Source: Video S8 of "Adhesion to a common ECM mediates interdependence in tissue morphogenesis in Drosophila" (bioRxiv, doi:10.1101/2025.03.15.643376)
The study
During dorsal closure, two lateral epidermal sheets stretch and fuse at the dorsal midline. The dorsal trunks, the main tubes of the tracheal (respiratory) system, shift dorsally at similar stages. The authors use live imaging and tissue-specific perturbations of adhesion and extracellular matrix to ask whether and how the two tissues influence each other.

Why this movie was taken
To test integrin function in the trachea. Left: control embryo. Right: embryo expressing deGradFP under the tracheal driver btl-gal4, designed to send GFP-tagged proteins to proteasomal degradation in tracheal cells. Cyan: β-Integrin::GFP (GFP inserted at the mys locus), which also lets the epidermis and other tissues be seen. Red: btl>CD4::mIFP, a tracheal membrane marker; trunks and dorsal branches belong to this system. Live imaging, shown as maximum intensity projections. Each panel has its own clock in minutes, and the two can differ; frame interval not stated. Scale bars 30 µm. The movie opens with a title card.

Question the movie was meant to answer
How do the tracheal trunks and the epidermis look and move over time in control and btl>deGradFP embryos?

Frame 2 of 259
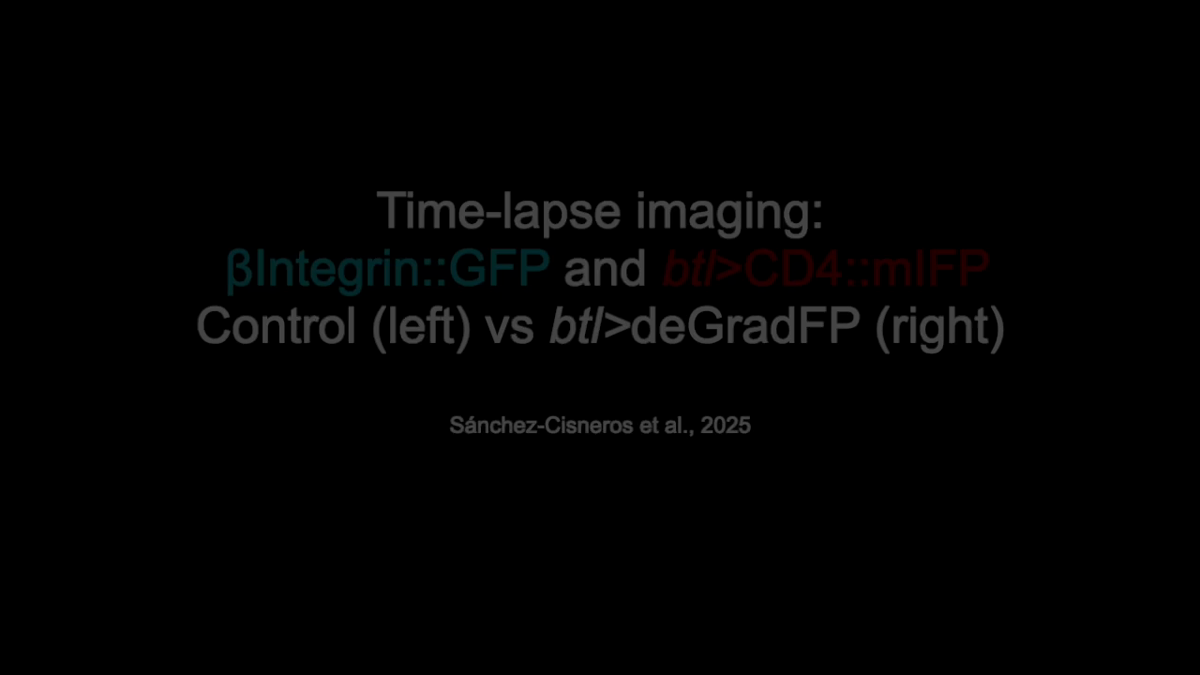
Two tissues are about to move toward the dorsal midline of the Drosophila embryo. The lateral epidermal sheets stretch over the shrinking amnioserosa and fuse, while the tracheal dorsal trunks, epithelial tubes that run along each flank, shift dorsally beneath them. From other work, each trunk forms by fusion of segmental branches, and dorsal branches extend from it, led by migrating tip cells.

Integrins are αβ heterodimers that bind extracellular matrix outside the cell and connect through talin to actin inside. β-Integrin, encoded by mys, is the main β subunit, so tracheal cells could use it to grip the matrix between themselves and neighbouring tissues. The deGradFP embryo tests this: a GFP-binding nanobody fused to an F-box recruits the cell's own ubiquitin ligase machinery, sending β-Integrin::GFP to the proteasome only where btl-gal4 is active. Epidermal integrin should be spared, so an epidermal change would suggest influence from the trachea, although btl-gal4 is not perfectly restricted to it. CD4::mIFP has no GFP and should still outline tracheal membranes.

No embryo is visible yet; the frame is a title card naming the two genotypes, so the starting stage, integrin loss and trunk position cannot be judged.

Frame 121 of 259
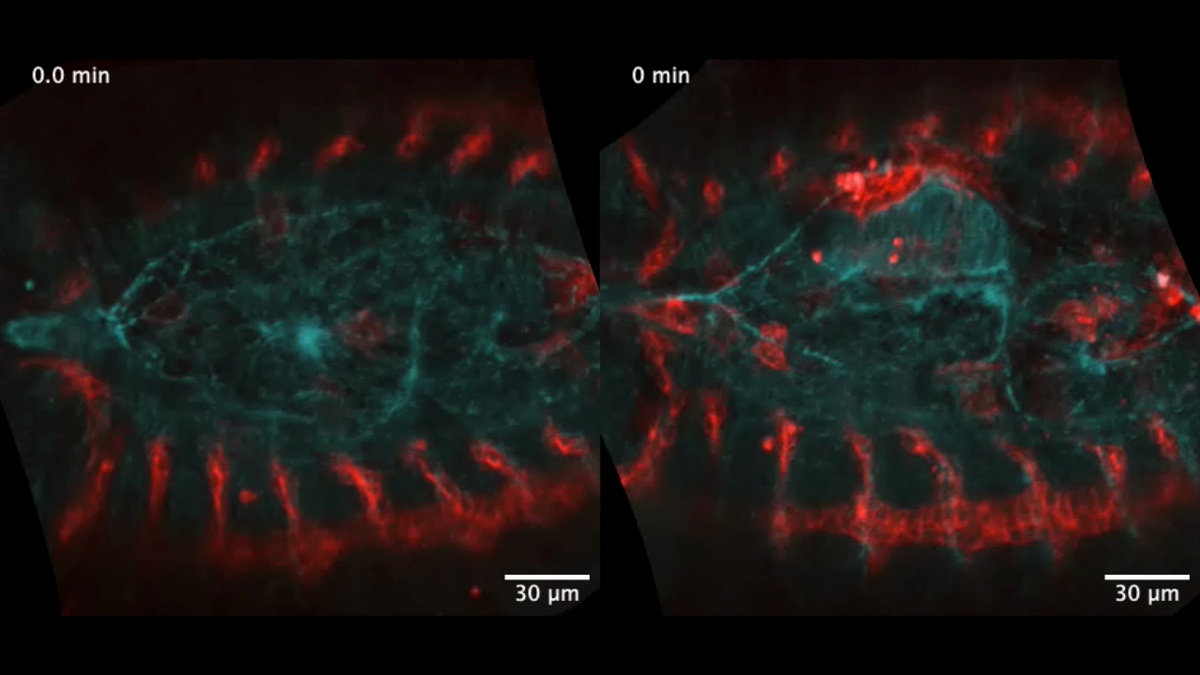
Both embryos are at their first time point, with dorsal closure already under way. β-Integrin::GFP marks the border where epidermis meets amnioserosa. In the control, the two edges meet at one canthus and enclose an eye-shaped opening. Curved integrin-rich bands within it are probably gut and its visceral muscle, since the projection merges depths.

In both embryos, segmental dorsal branches point toward the midline, and a continuous trunk is visible along one flank. Tracheal patterning is therefore recognisable despite deGradFP. Integrin loss cannot be confirmed, because tracheal GFP is not clearly resolved even in the control.

The deGradFP embryo already has a distorted opening: an integrin-positive dome about 55 µm long, striated across the body axis, lies beside a clump of CD4::mIFP-positive cells. The dome could be a bunched part of the amnioserosa, or gut with its circular muscle showing through torn amnioserosa. From other work, the amnioserosa tears away from the epidermis in mys mutants (PMC10803605), but individual variation or damage is possible here. CD4::mIFP-positive cells lie within the opening in both embryos, suggesting that the driver is active outside the trachea, so integrin loss may not be exclusively tracheal. Movement cannot yet be judged.

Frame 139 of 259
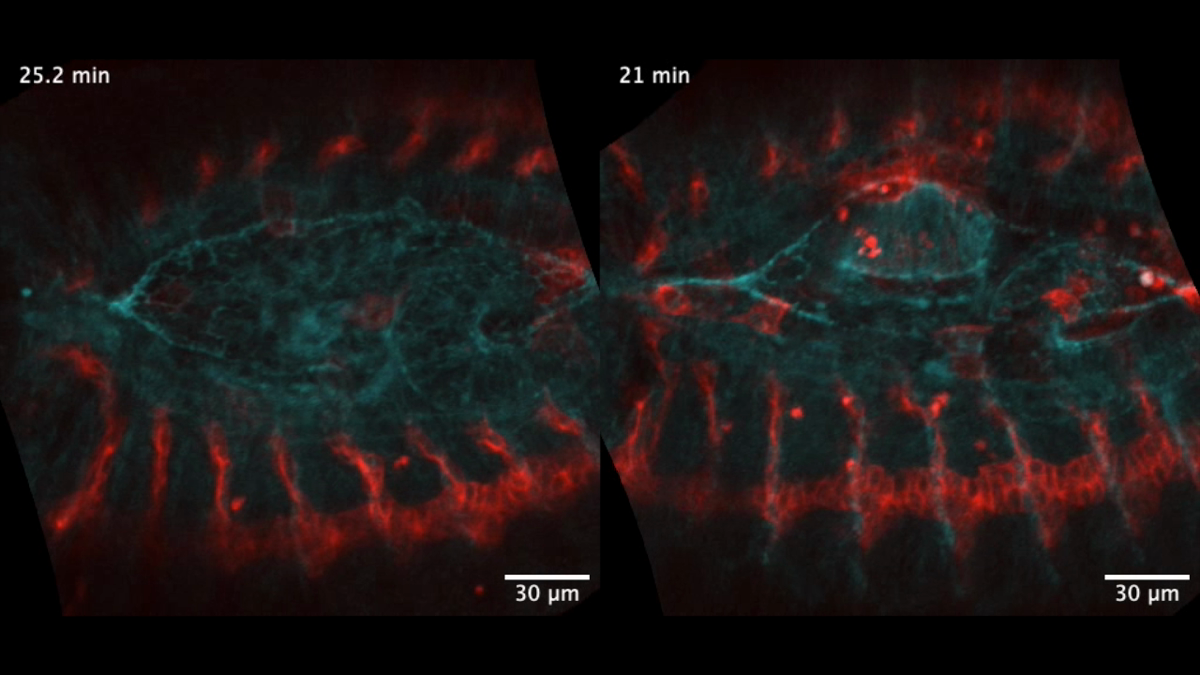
Dorsal closure advances in both embryos, and the tracheal system moves dorsally with it. In the control, the epidermal edge on the flank with the visible trunk nears the midline. That trunk and its dorsal branches shift the same way by about 4 µm, partly because the whole embryo moves, while the opposite branches barely move. From other work, amnioserosa contraction, edge tension and zippering drive closure.

The deGradFP trunk shifts dorsally by about 13 µm, but the canthus moves 6–7 µm in the same direction. About half of the rise is therefore probably embryo rolling, leaving an approach of roughly 7 µm. The trunk remains continuous, so any integrin loss has not stopped its displacement. The epidermal edges zip together at one canthus, but closure is uneven: the striated dome shrinks slightly yet stays exposed, while the edge beside it hardly advances. The adjacent CD4::mIFP-positive clump thins, and rounded bodies appear over the dome.

One rounded body travels along a dorsal branch to its tip, so the apparent fork there need not be new branching. Similar mobile bodies in the control are probably haemocytes carrying labelled debris.

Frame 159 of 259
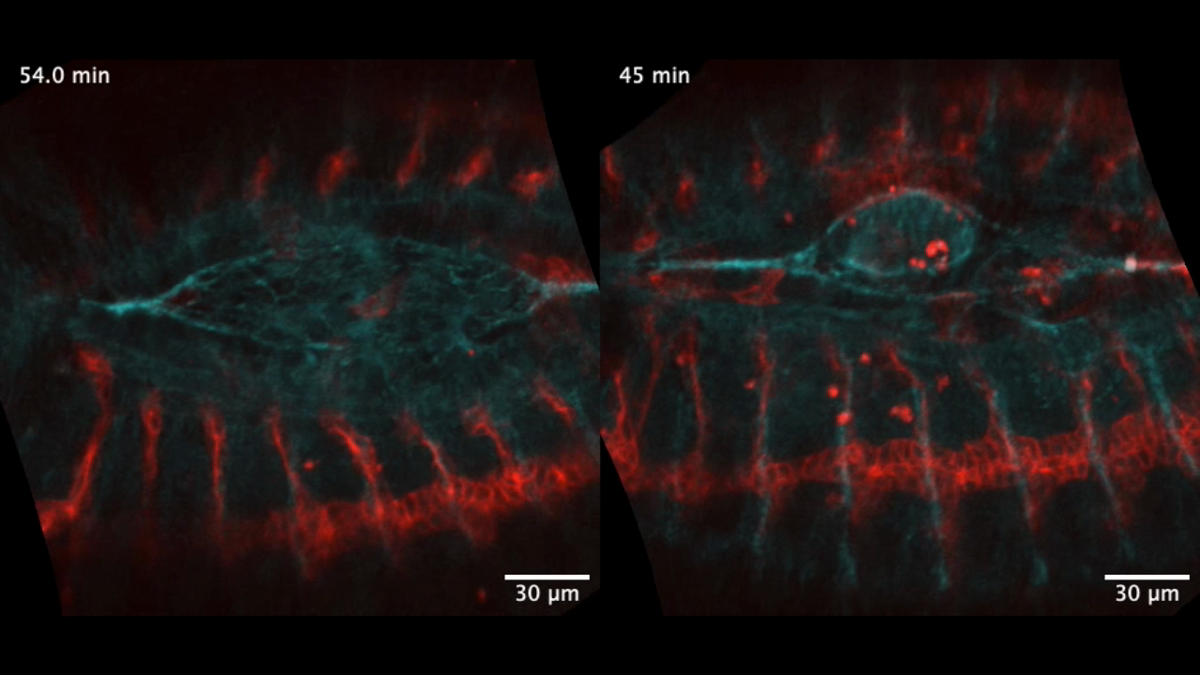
Zippering now dominates closure in both embryos. In the control, the epidermal edges draw together and the opening loses about a third of its width; the seam lengthens by roughly 15 µm at one canthus, and a seam now also shows at the other. The visible trunk shifts dorsally only a few micrometres.

The deGradFP seam also lengthens and straightens, but the edge beside the striated dome still bows around it. The dome narrows into an oval pocket, so the obstacle is probably local rather than a general failure of zippering. The trunk rises about 9 µm, yet the seam moves the same way, so its approach to the midline is only a few micrometres, comparable to the control. The trunk remains continuous.

Integrin-positive stripes along the deGradFP dorsal branches extend past the trunk, so they are probably muscle or segment-border attachments, not retained tracheal integrin. The bodies at the branch tip leave it, confirming that its fork was not branching; clustered bodies resemble inclusions in haemocytes.

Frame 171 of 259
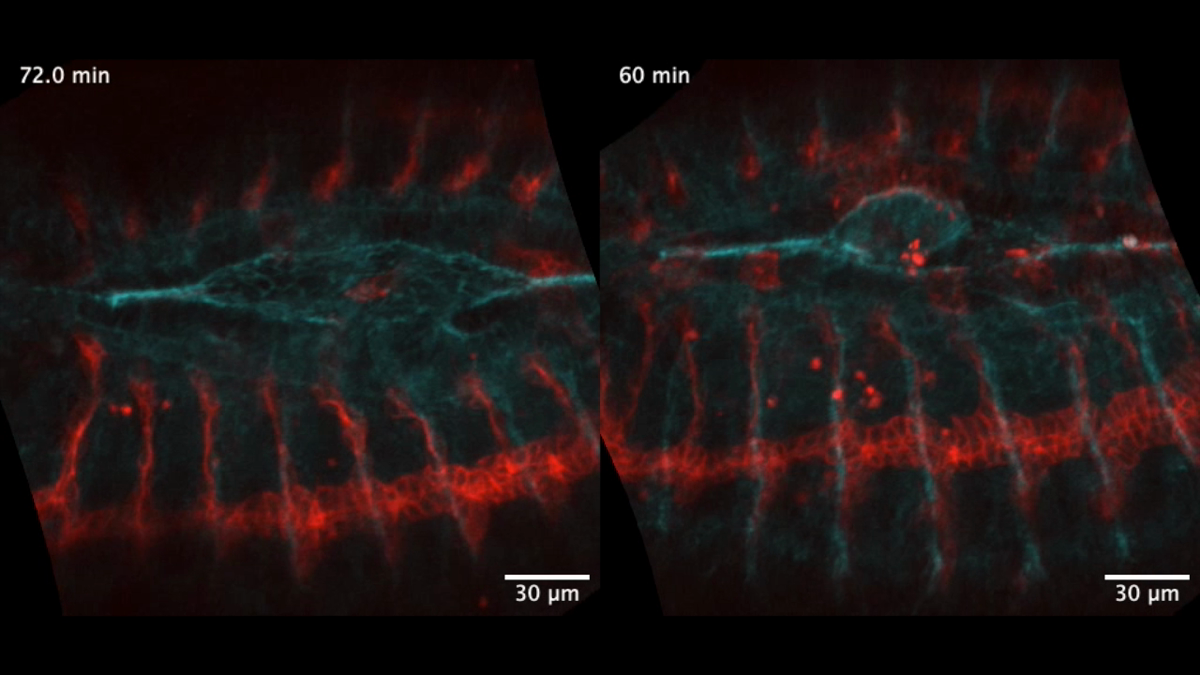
Zippering continues in the control as both canthi advance inward. In 18 min the opening loses roughly a quarter of its width and one seam gains about 15 µm. A CD4::mIFP-positive cell inside it flattens along with the opening, as expected if it is a contracting amnioserosa cell. The visible trunk rises about 4 µm, but much of this comes in an abrupt shift between 65 and 72 min that carries the seam 3–4 µm the same way. The trunk therefore gains only about 1 µm on the midline. The opposite dorsal branches come into fuller view and move about 2 µm toward the midline, so that flank is probably being drawn dorsally.

In the deGradFP embryo, the free epidermal edge draws up against the striated dome, while a broken integrin-positive line forms between the dome and the seam beyond it. The edges therefore still advance and probably join around the obstacle. The dome shortens slightly but remains exposed, consistent with a local blockage.

The deGradFP trunk stays continuous and shifts about 7 µm, but the seam moves about 6 µm the same way. Net approach is thus at most a few micrometres, much of the shift probably being whole-embryo rolling. Impaired trunk movement is not evident here, but tracheal integrin loss remains unverified.

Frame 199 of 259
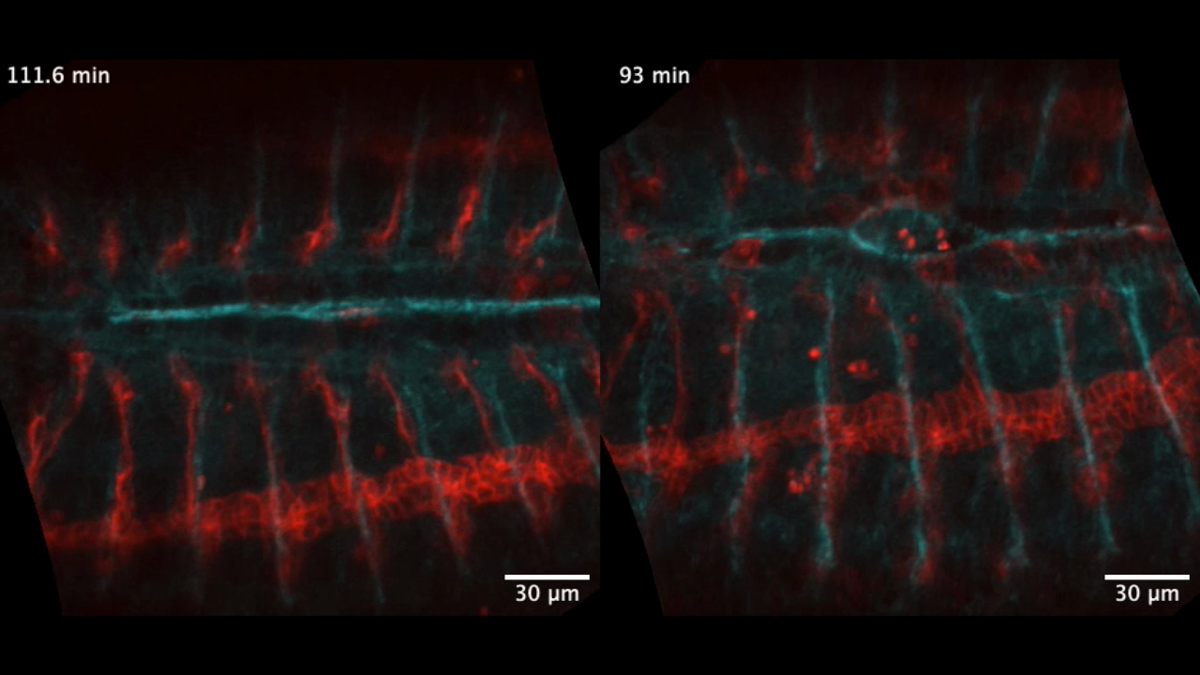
The control completes dorsal closure: zippering from both canthi reduces the opening to a small spindle by 104 min, and the edges meet along a continuous β-Integrin-rich seam by 112 min. The opening's lacy integrin network collapses with it, as expected for amnioserosa, and the CD4::mIFP-positive cell becomes a sliver in the seam. From other work, amnioserosa cells are internalised and die.

Dorsal branches on the control's opposite flank move roughly 20 µm toward the midline, and a faint band there is probably the second trunk. The visible trunk rises only 2–3 µm while the seam moves about 7 µm toward it. Trunk and midline thus draw roughly 10 µm closer, partly because the seam recovers from its earlier abrupt shift.

In the deGradFP embryo, the seam beyond the dome becomes more continuous, and the dome shrinks by a quarter or more in length but remains. The trunk, still continuous, rises 6–8 µm against 2–3 µm for the seam, so it approaches the midline by about 4–5 µm.

In both embryos the trunk and its branches also slide about 6 µm along the body axis, so displacement is not purely dorsal. Integrin stripes strengthen in both, consistent with maturing muscle attachments.

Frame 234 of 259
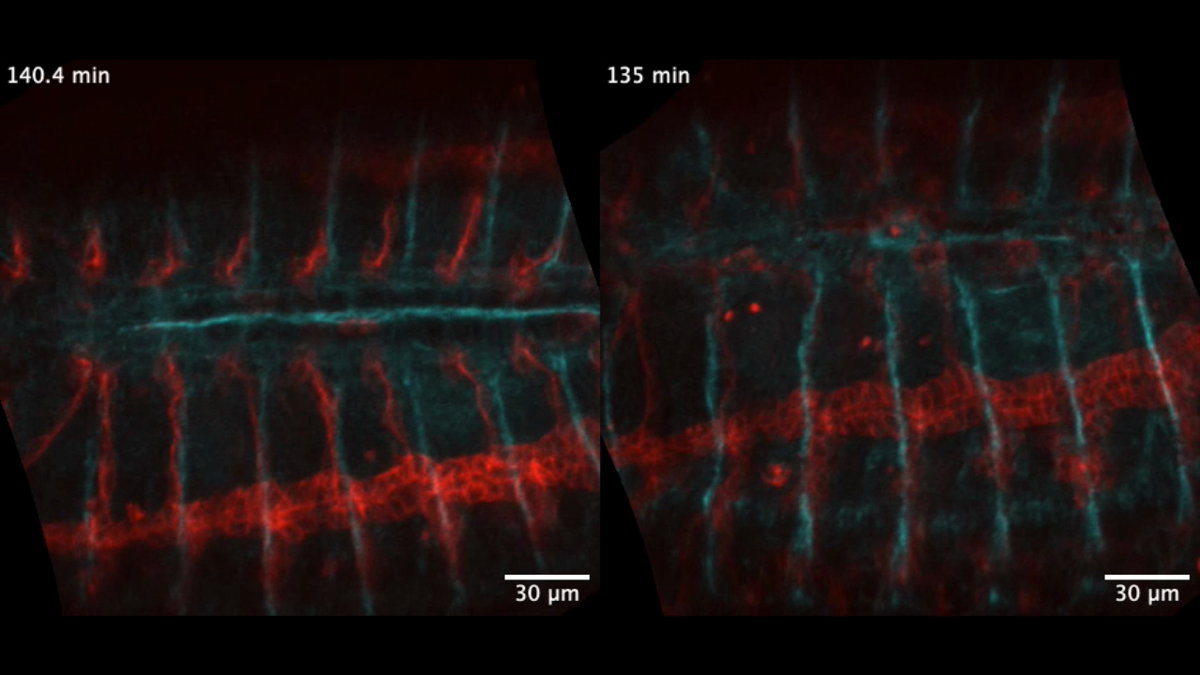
The deGradFP embryo nearly finishes closing at its delayed site. The integrin-bounded dome, about 30 µm long and 20 µm wide at 93 min, shrinks steadily to a small integrin-rich knot about 18 µm by 9 µm at 135 min, with CD4::mIFP-positive material still inside. Closure there was therefore delayed, not prevented. The shrinkage would fit a contracting amnioserosa remnant, but edges closing over gut could give the same outline, so the dome's identity stays open.

The deGradFP trunk stays continuous and rises about 6 µm while the seam barely moves, so most of this approach to the midline is probably real. Some dorsal branches look thinner and fainter, from stretching, depth or bleaching. One separates visibly from its strengthening integrin stripe, supporting the view that the stripes are not tracheal. Mobile rounded bodies still wander between branches, as haemocytes would.

The control holds its closed state to 140.4 min, where its clock stops: its seam thins, its trunk rises about 1 µm and its dorsal branches also become fainter. Tracheal integrin loss remains unverified.

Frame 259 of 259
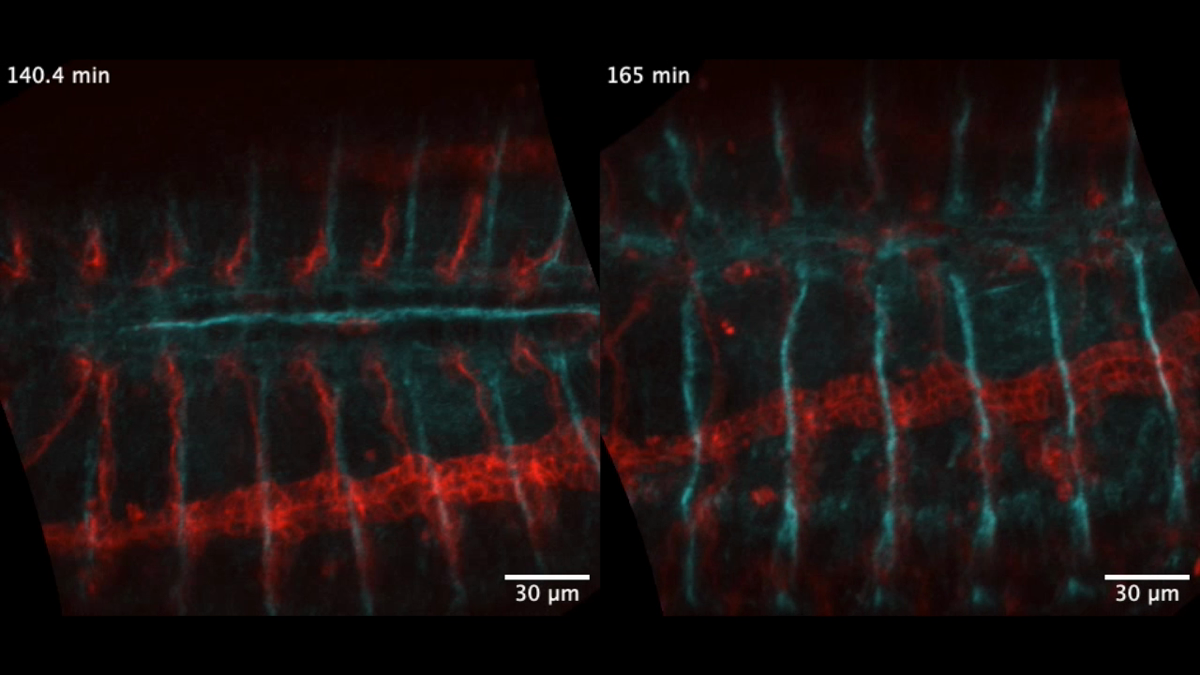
The deGradFP trunk becomes visibly wavy as the embryo completes closure. Between 135 and 165 min the tube arches dorsally between dips, and a line along its middle, possibly the lumen boundary, arches with it. Its undulation about a smooth course reaches about 2 µm, roughly twice its value at 21–45 min. A tube lengthening between fixed points would bow like this, and weaker anchorage to surrounding matrix could allow it, but the movie measures neither. The trunk stays continuous and rises another 3–5 µm as the closure site shifts slightly toward it, so the approach continues.

The integrin-rich knot flattens into a diffuse patch, and the CD4::mIFP-positive bodies within it separate and disappear from view. This fits clearance of the last amnioserosa material, probably by haemocytes. The bright seam beside it fades as the fused epidermis probably remodels its temporary edge contacts. Integrin stripes on both flanks shift 4–9 µm along the body axis toward one end but barely move at the other, suggesting slight segment stretching or embryo movement.

The control panel is frozen at 140.4 min, when its trunk was straighter (about 1.1 µm), so late stages cannot be compared. DeGradFP did not prevent trunk displacement or closure here, but one embryo per genotype and unconfirmed integrin loss cannot show what caused the delay or the waviness.

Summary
Two tissues converge on the dorsal midline. The epidermal sheets advance over the amnioserosa, and the tracheal trunks shift dorsally beneath them. From other work, amnioserosa contraction, edge tension and zippering drive closure. Integrins link cells to matrix and so could couple the tissues.

In the control, zippering from both canthi narrows the opening between 25 and 72 min, and a continuous β-Integrin-rich seam forms by 112 min. The seam persists to 140 min, when this panel stops. The visible trunk and the dorsal branches of both flanks move toward the midline.

In the deGradFP embryo, the edges zip on either side of an integrin-bounded striated dome, either residual amnioserosa or gut showing through it. The dome persists at 93 min, shrinks to a knot by 135 min and is a diffuse patch by 165 min. The trunk stays continuous and rises dorsally, though part of that rise is probably embryo rolling, and it becomes wavy between 135 and 165 min. Integrin stripes, probably muscle attachments, strengthen in both embryos.

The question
The movie answers this partly. In both embryos the epidermis closes and a continuous trunk moves dorsally. The trunk approaches the midline by roughly 15 µm in the control (25–140 min) and in the deGradFP embryo (21–135 min), where approach continues to roughly 20 µm by 165 min. DeGradFP therefore did not visibly block trunk movement. Two things differ. The control seam is straight and complete at 112 min (frame 199), whereas the deGradFP edges bow around a dome at 21–93 min (frames 139, 171, 199) and close later. The late deGradFP trunk undulates (frames 234–259), more than the control trunk at 140 min.

The movie does not establish why. Tracheal integrin loss is never resolved, the embryos may differ in starting stage, and there is one embryo per genotype. The closure defect was present from the first time point, so its origin is unseen.

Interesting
1. CD4::mIFP labels cells inside the opening in both embryos, probably amnioserosa. DeGradFP could therefore remove integrin there and delay closure directly, without tracheal involvement. From other work, the amnioserosa detaches from the epidermis in mys mutants (PMC10803605). I am fairly sure of the expression, but unsure of the cause. Test: co-label amnioserosa, measure its β-Integrin::GFP, and compare deGradFP driven by amnioserosa-specific and more strictly tracheal drivers across many embryos.

2. The deGradFP trunk deviates from a smooth course by about 1 µm early, 1.7 µm at 135 min and 2 µm at 165 min; the control reaches only 1.1 µm at 140 min. Integrin-based anchorage might keep the growing tube straight, but stage and embryo movement are alternatives. I am fairly sure of the waviness, but unsure of its cause. Test: stage-matched three-dimensional imaging with a lumen marker, measuring tube length and curvature in many embryos.

3. Strengthening integrin stripes run close to the dorsal branches in both embryos, and one branch separates from its stripe in deGradFP. Muscle attachment sites might guide or anchor branches, or the two may merely share segmental position. The alignment is clear, its function speculative. Test: label muscle and tendon cells, then ablate attachments and track branches.

